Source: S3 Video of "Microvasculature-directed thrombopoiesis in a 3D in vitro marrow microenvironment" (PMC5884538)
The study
The authors build a human marrow vascular microenvironment in vitro. Microchannels in type I collagen gel are lined with human umbilical vein endothelial cells (HUVECs) and perfused with endothelial growth medium plus thrombopoietin. Human megakaryocytes, differentiated from cord blood or mobilised peripheral blood CD34+ cells, are embedded in the surrounding gel.

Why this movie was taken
It is one of three live recordings of megakaryocytes in the matrix near a microvessel. No inhibitor is mentioned. It is a single grey panel, apparently transmitted light, with no fluorescent marker; the imaging mode and cell source for this movie are not stated. Vessels are about 100 µm in diameter; there is no scale bar. The first frame has a white arrowhead whose meaning is not explained. The printed clock runs from 00:00 to 13:55 "min" over 168 frames, about 5 s apart if read as min:s; the paper does not confirm the interval, and h:min (5 min apart) cannot be excluded.

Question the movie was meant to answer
What do megakaryocytes in the matrix do over time, in shape and position, in relation to the vessel?

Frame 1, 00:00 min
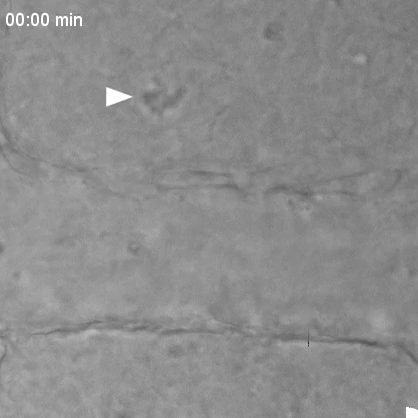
The system is an engineered marrow vessel: a HUVEC monolayer lines a perfused channel in type I collagen, and human megakaryocytes sit in the gel outside it, standing in for the perivascular niche. In marrow, mature megakaryocytes settle against sinusoids and push proplatelets, or larger fragments, through the endothelium into flowing blood. Thrombopoietin in the medium supports their maturation, while endothelial chemokines such as CXCL12 are thought to help draw them to the wall. The movie asks whether a megakaryocyte in this matrix stays put, changes shape, or travels to the vessel.

At the start, the endothelium forms two roughly parallel walls, seen edge-on as refractile lines with the lumen between them. The upper wall splits into several strands, probably overlapping endothelial edges or slightly retracted gel. The arrowed cell, presumably a megakaryocyte, lies in collagen outside this wall. If the lumen is about 100 µm wide, the cell spans roughly 30 µm and lies some 40 µm from the endothelium, without visible contact. Its lobed, angular outline suggests it is already protruding into the matrix rather than resting as a sphere, though one frame cannot show movement. A small round body projects over the lumen; without depth information, it could lie inside, above or below the vessel.

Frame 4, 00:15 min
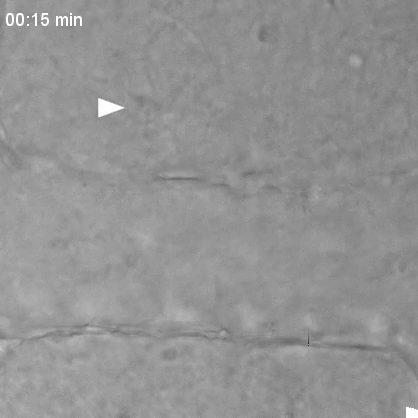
The marked megakaryocyte has stayed in the collagen, still tens of micrometres from the endothelium and without visible contact. It goes from a lobed, angular outline to a rounder cup shape, then to a faint, broken contour. Cortical actomyosin could be pulling lobes in and pushing others out, as in amoeboid movement. However, the endothelial strands nearest it fade and sharpen in patches over the same period, so focal drift probably explains much of its fading. The cell may also have moved in depth; nothing here shows lysis or fragmentation.

The arrowhead is a tracking mark, but it moves about 9 µm, farther than the cell itself. The gel drifts about 4 µm, which accounts for most of the shift of the cell's darkest lobe. The 2-3 µm left over runs mainly along the vessel, so this is not yet migration.

Any real endothelial reshaping took 15 minutes rather than 15 seconds: a companion recording of this same vessel in another focal plane carries an hour:minute:second clock whose events fall at matching times.

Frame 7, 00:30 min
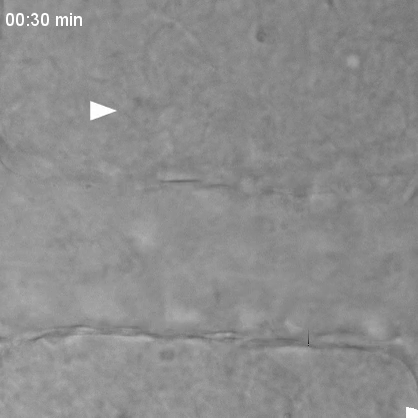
The megakaryocyte is holding its place in the collagen, with no measurable advance toward the vessel and no extension or contact visible. Its remaining dark edge shifts only about as far as the other bodies embedded in the gel, so the matrix and cell are moving together. The arrowhead moves farther than that edge, making it a poor measure of displacement. The cell's contour is too faint to tell whether it is still remodelling its cortex.

The endothelium changes more. On the near wall, the sharpest strand settles little more than a micrometre toward the lumen and fades at both ends, without sliding along the vessel. On the far wall, a small rounded bump flattens into a lens-shaped profile, and overlapping strands become more distinct. HUVECs are probably shifting and respreading edges at their junctions over these 15 minutes, a slow pace that suits endothelial motility, though focus may contribute. The lumen keeps its width.

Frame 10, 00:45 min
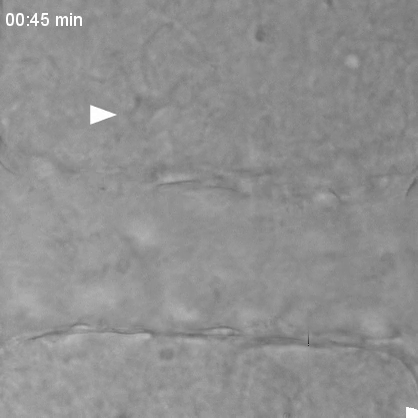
The endothelium is still remodelling while the megakaryocyte stays in the collagen. Along the near wall, a HUVEC edge tilts and the neighbouring strand bows toward the lumen, while farther along a broad, bright profile narrows into a rounded bump with a sharp, curved margin. On the far wall, the lens-shaped profile thickens again, so its earlier flattening was not lasting spreading. These bulges are probably nucleated cell bodies shifting as junctional edges slide, though changing focus could sharpen them. An adherent or transmigrating cell is a weaker possibility.

A small particle beside the near wall moves about 10 µm along the vessel, mostly in the last step. Residual flow or a moving cell surface could carry it; its identity is unclear.

The megakaryocyte's dark edge sharpens without advancing, and a faint, pale contour appears on its vessel-facing side. This could be a broad lobe pushing into the gel, or a margin returning to focus. No contact with the endothelium is visible.

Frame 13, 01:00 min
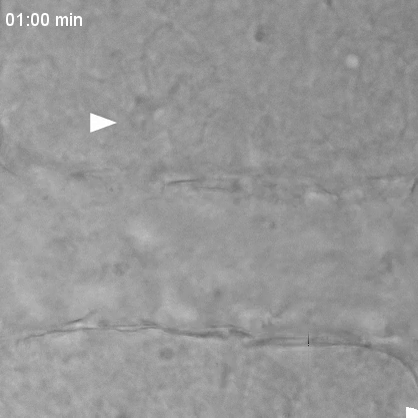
The HUVEC lining is still sliding and lifting its edges, while the megakaryocyte changes shape in place. Bodies in the gel hold still over this interval, so these changes are not shared drift. On the far wall, a lens-shaped profile gives way to an oblique edge angled into the lumen, probably a cell margin lifting as its junctional contacts rearrange. On the near wall, the sharpest strand loses several micrometres from one end and the rounded bump becomes broader and flatter, though focus may contribute.

The particle beside the near wall creeps about 5 µm farther in the same direction, with a pause. Free flow would probably sweep it away, so attachment to a moving cell surface is now likelier.

The megakaryocyte's dark edge stays put, but a faint, rounded outline becomes legible on its vessel-facing side, its lower rim about 15 µm from the edge and roughly level with the arrowhead. The dark edge is therefore probably the cell's rear, and the arrowhead probably marks its front. A pale patch flanking the cell shrinks over the same interval; a retracting lobe or a change of focus could explain it. No proplatelet or endothelial contact is visible.

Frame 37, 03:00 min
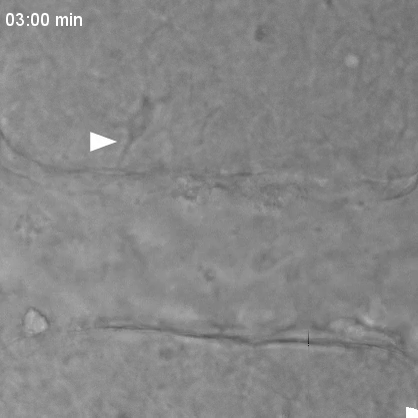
The megakaryocyte has begun reaching for the vessel. Its rear stays where the dark edge was, while its body tapers toward the wall from about 01:25 and then sends a thin process about 20 µm farther, ending within a few micrometres of the endothelium. Neighbouring bodies in the gel hold still, so this is not shared drift, though sharper focus helps reveal the body. The process lengthens mostly between 02:20 and 02:50, about 0.7 µm/min at five minutes per frame. A microtubule-supported proplatelet or an actin-driven migratory protrusion could both look like this; no beads are visible, and contact with endothelium is unresolved.

On the far wall, a granular, lumpy cell compacts into a refractile body about 15 µm across, beside a stretch where the endothelial line has faded. In the companion plane of this vessel a second, separate body already lies next to it, so rounding or loosening of neighbouring cells fits better than one cell preparing to divide. A lumpy cluster also appears under the near wall from about 02:20, and others lie over the lumen. HUVECs rounding or blebbing, or adhering blood-lineage cells, are possible; death is not shown.

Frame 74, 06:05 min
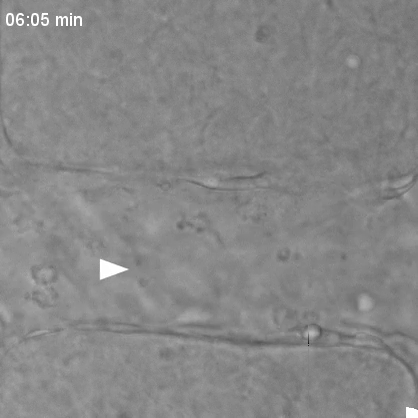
The megakaryocyte crosses the line of the endothelium as a whole cell. Its process meets the near wall at about 03:20, and by 03:55-04:10 a tip projects on the lumen side while the bulk of the cell is still in collagen. The rear then lets go, moving more than 20 µm in about 15 minutes, and by 04:40 the gel is empty. The order of front through first, body squeezed across, tail last is what actomyosin-driven transmigration would produce, and it makes the earlier process migratory rather than a proplatelet. The local wall line stays faint where the cell passed. Wall and cell are both in view as it passes, which favours passage through the lining, though luminal entry and crawling beneath the endothelium cannot be separated.

By 05:05 the cell is a smooth, oblique spindle about 38 µm long, creeping toward the far wall. It fades here after 05:30, leaving small dark bodies at the arrowhead by 06:05. A companion recording in another plane still shows the spindle's outline there, so loss of focus explains the fading better than fragmentation. No platelet shedding is visible.

The far-wall body is joined by a neighbour at about 03:25; both then lie lobed and rounded over the lumen. Another cell rounds up on that wall around 05:30.

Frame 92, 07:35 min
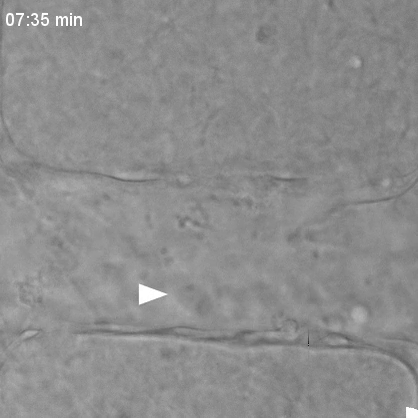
The marked megakaryocyte keeps crawling within the vessel's outline, advancing about 30 µm along the vessel and toward the far wall while bodies in the gel barely move. Its small dark bodies advance gradually rather than scattering, and around 07:30 a faint rounded outline roughly 20 µm across surrounds them, so they are probably granules or folds inside one intact cell. A companion recording in another plane follows an elongated profile at the same place until 06:55, which supports the identity up to then; after that it rests on the arrowhead. At about 0.3-0.4 µm/min, adhesion-based crawling fits better than free carriage by flow. A second pair of granules follows a parallel path, so another cell may be moving there. No proplatelet is visible, and depth remains unresolved.

The endothelium reorganises more strongly. Late in the interval, a long, thin edge swings from one end of the near wall into the lumen, probably a HUVEC margin or sheet retracting as its adhesions release. On the far wall, the round cell shifts about 15 µm, then becomes lumpy and less refractile, through either respreading or blebbing. The paired lobed bodies fade without visibly spreading, which gives little support to division.

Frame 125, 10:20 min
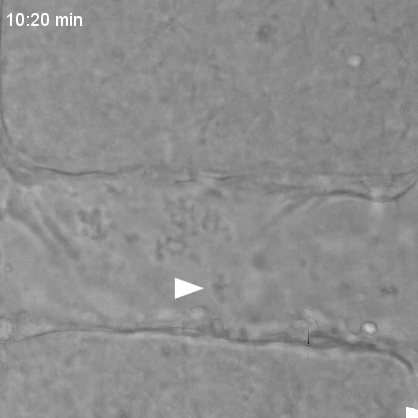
The marked cell, presumably still the megakaryocyte, rounds up and then opens out again. From 07:55 to about 08:25 it is a compact, dark body roughly 20 µm across; by 09:00 this has given way to separate granules, as if the cell had flattened and spread. Around 09:40-09:50 the granules string out toward the far wall, then regroup into a small, spindle-shaped cluster. Net travel is slow, about 15-18 µm along the vessel, or 0.1 µm/min, while bodies in the gel barely move. Rounding then respreading fits a cell changing its adhesions; a focal change could exaggerate it. Small rounded bodies appear on the far wall beneath it and remain. They could be detached fragments or a neighbouring cell, since no proplatelet shaft or separation is visible.

The endothelium remodels reversibly. The near-wall edge lies back along the wall by 09:20, then slants into the lumen again from 10:00, which suggests cycles of spreading and retraction. The paired lumpy bodies settle against the far wall by about 09:00. Near one end, oblique ridges sharpen across the lumen, probably elongated HUVECs or a folded sheet.

Granular clusters beside the near wall hold ring-like arrangements for about an hour, as perinuclear granules of a flattened cell might. The marked granules could likewise belong to an endothelial cell, leaving the megakaryocyte's identity uncertain.

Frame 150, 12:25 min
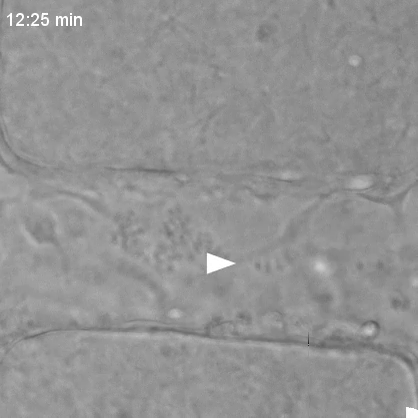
The marked cell, still only presumed to be the megakaryocyte, keeps moving along the vessel within its outline while bodies in the gel stay put. Its granules advance about 30 µm, or 0.25 µm/min on an h:min clock, mostly before 11:25. They then stall, bunch together around 11:50-12:10, and line up again in a row about 20 µm long. Repeated stretching and gathering fits a flattened, adherent cell crawling by protrusion and contraction. A beaded proplatelet could also look like this row, but no shaft or parent body is visible.

Other cells rearrange independently. One granular cluster shifts about 20 µm toward its neighbour, consistent with granules carried inside a moving HUVEC. The near-wall edge reaches deepest into the lumen around 11:50, beside a dark, elongating profile that later shortens near a new refractile spot, perhaps a cell retracting or rounding. At the vessel's other end, the oblique ridges give way to a teardrop-shaped cell with a tapered tail, making separate elongated cells likelier than a folded sheet.

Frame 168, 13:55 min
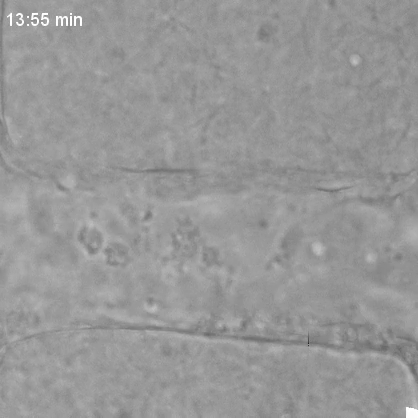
The marked cell, still only presumed to be the megakaryocyte, has nearly stopped travelling but keeps rearranging. Its granules advance less than 10 µm along the vessel, mostly by 13:20, and the arrowhead overstates this step. They then gather into a short oblique cluster by 13:55. The near-wall edge swings more upright, shortens and fades, its inner end meeting the granules. Granules and edge may therefore belong to one spread cell that is retracting, which could be endothelial. No proplatelet or shed fragment is visible.

More than 100 µm away, beside the teardrop-shaped cell, a granular body about 15 µm across appears by 13:20, and a second stands next to it by 13:30; they stay paired as the teardrop fades. Division, rounding or blebbing cells, or arrival into focus could explain them. On the far wall, a bright round cell is gone by 12:40 and a long, low profile occupies its place, as if it had respread. On the near wall, a bright, rounded profile thins to a spindle, probably a HUVEC flattening.

Overall, the movie shows a cell moving from collagen across the endothelial line and then crawling slowly within the vessel's outline; free entry into the lumen and platelet release remain unshown.

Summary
Human megakaryocytes in collagen beside a perfused HUVEC channel mimic the perivascular marrow niche, where thrombopoietin and probably endothelial cues such as CXCL12 shape their behaviour. A companion recording of this same vessel carries an hour:minute:second clock, so this movie lasts about 14 hours at 5 minutes per frame. Until about 01:00 the marked cell remains in the gel, some 40 µm from the wall if the lumen is 100 µm wide. Its body then tapers toward the vessel, and by 03:00 a thin process nearly reaches the endothelium. The process meets the wall at about 03:20, a tip shows on the lumen side by 03:55-04:10, and the body and tail follow by 04:40. From 05:05 a 38 µm spindle crawls within the vessel's outline. The marked cell later rounds up (07:55-08:25), opens into a granular cluster, advances again until about 11:25 and nearly stops by 13:55. Speeds of 0.1-0.7 µm/min, and about 1.6 µm/min as the rear crosses, suit adhesion-based, actomyosin-driven migration. HUVECs meanwhile lift, retract and respread their margins. The kymograph supports this: far-wall strands separate and merge, yet the wall shifts only by several micrometres and persists throughout.

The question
Largely answered. The megakaryocyte elongates, extends a process to the vessel and then passes the endothelial line as a whole cell, front first and tail last, between about 03:20 and 04:40. The companion recording shows the same sequence in a second focal plane. After crossing it crawls along the vessel. Whole-cell passage is notable: in mouse marrow most megakaryocytes enter sinusoids as large protrusions [PMC6211653], and intact cells in the lumen are rare unless restraints such as RhoA or β1/β3 integrins are removed [PMC5481742, PMC12507435]. Whether this cell reached the free lumen or stayed beneath or within the lining is unresolved. Its identity is supported until 06:55 by the companion recording and afterward rests on the arrowhead. No proplatelet or platelet release is demonstrated. By 13:55 the marked granules could belong to an endothelial cell.

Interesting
1. The near-wall line fades where the cell passes and stays faint there for more than two hours, while stretches beside it remain dark; a strong line spans the site by about 07:15. The endothelium may reseal slowly after transmigration, or a HUVEC edge may simply slide across that plane. My confidence in resealing is low to moderate. Confocal imaging of VE-cadherin and CD41, with a dextran leak test, would separate these.

2. A long near-wall edge repeatedly slants into the lumen and returns after 07:30. This could reflect HUVEC retraction and respreading as adhesions turn over. I am moderately confident that an edge moves, less so about its cause. Labelled actin and junctions could be compared with and without ROCK inhibition, and in vessels without megakaryocytes.

3. Rounded and granular bodies become conspicuous within the vessel's outline. Two far-wall bodies pair at about 03:25, but the companion plane shows them already separate by 03:00, which argues against division. The cluster under the near wall carries its own arrowhead in that recording, so the authors followed it, though its identity is not stated. Perinuclear HUVEC granules, rounding cells or megakaryocyte material remain possible, with low confidence in any one. Nuclear, CD31, CD41 and annexin V labels in z-stacks would distinguish them.

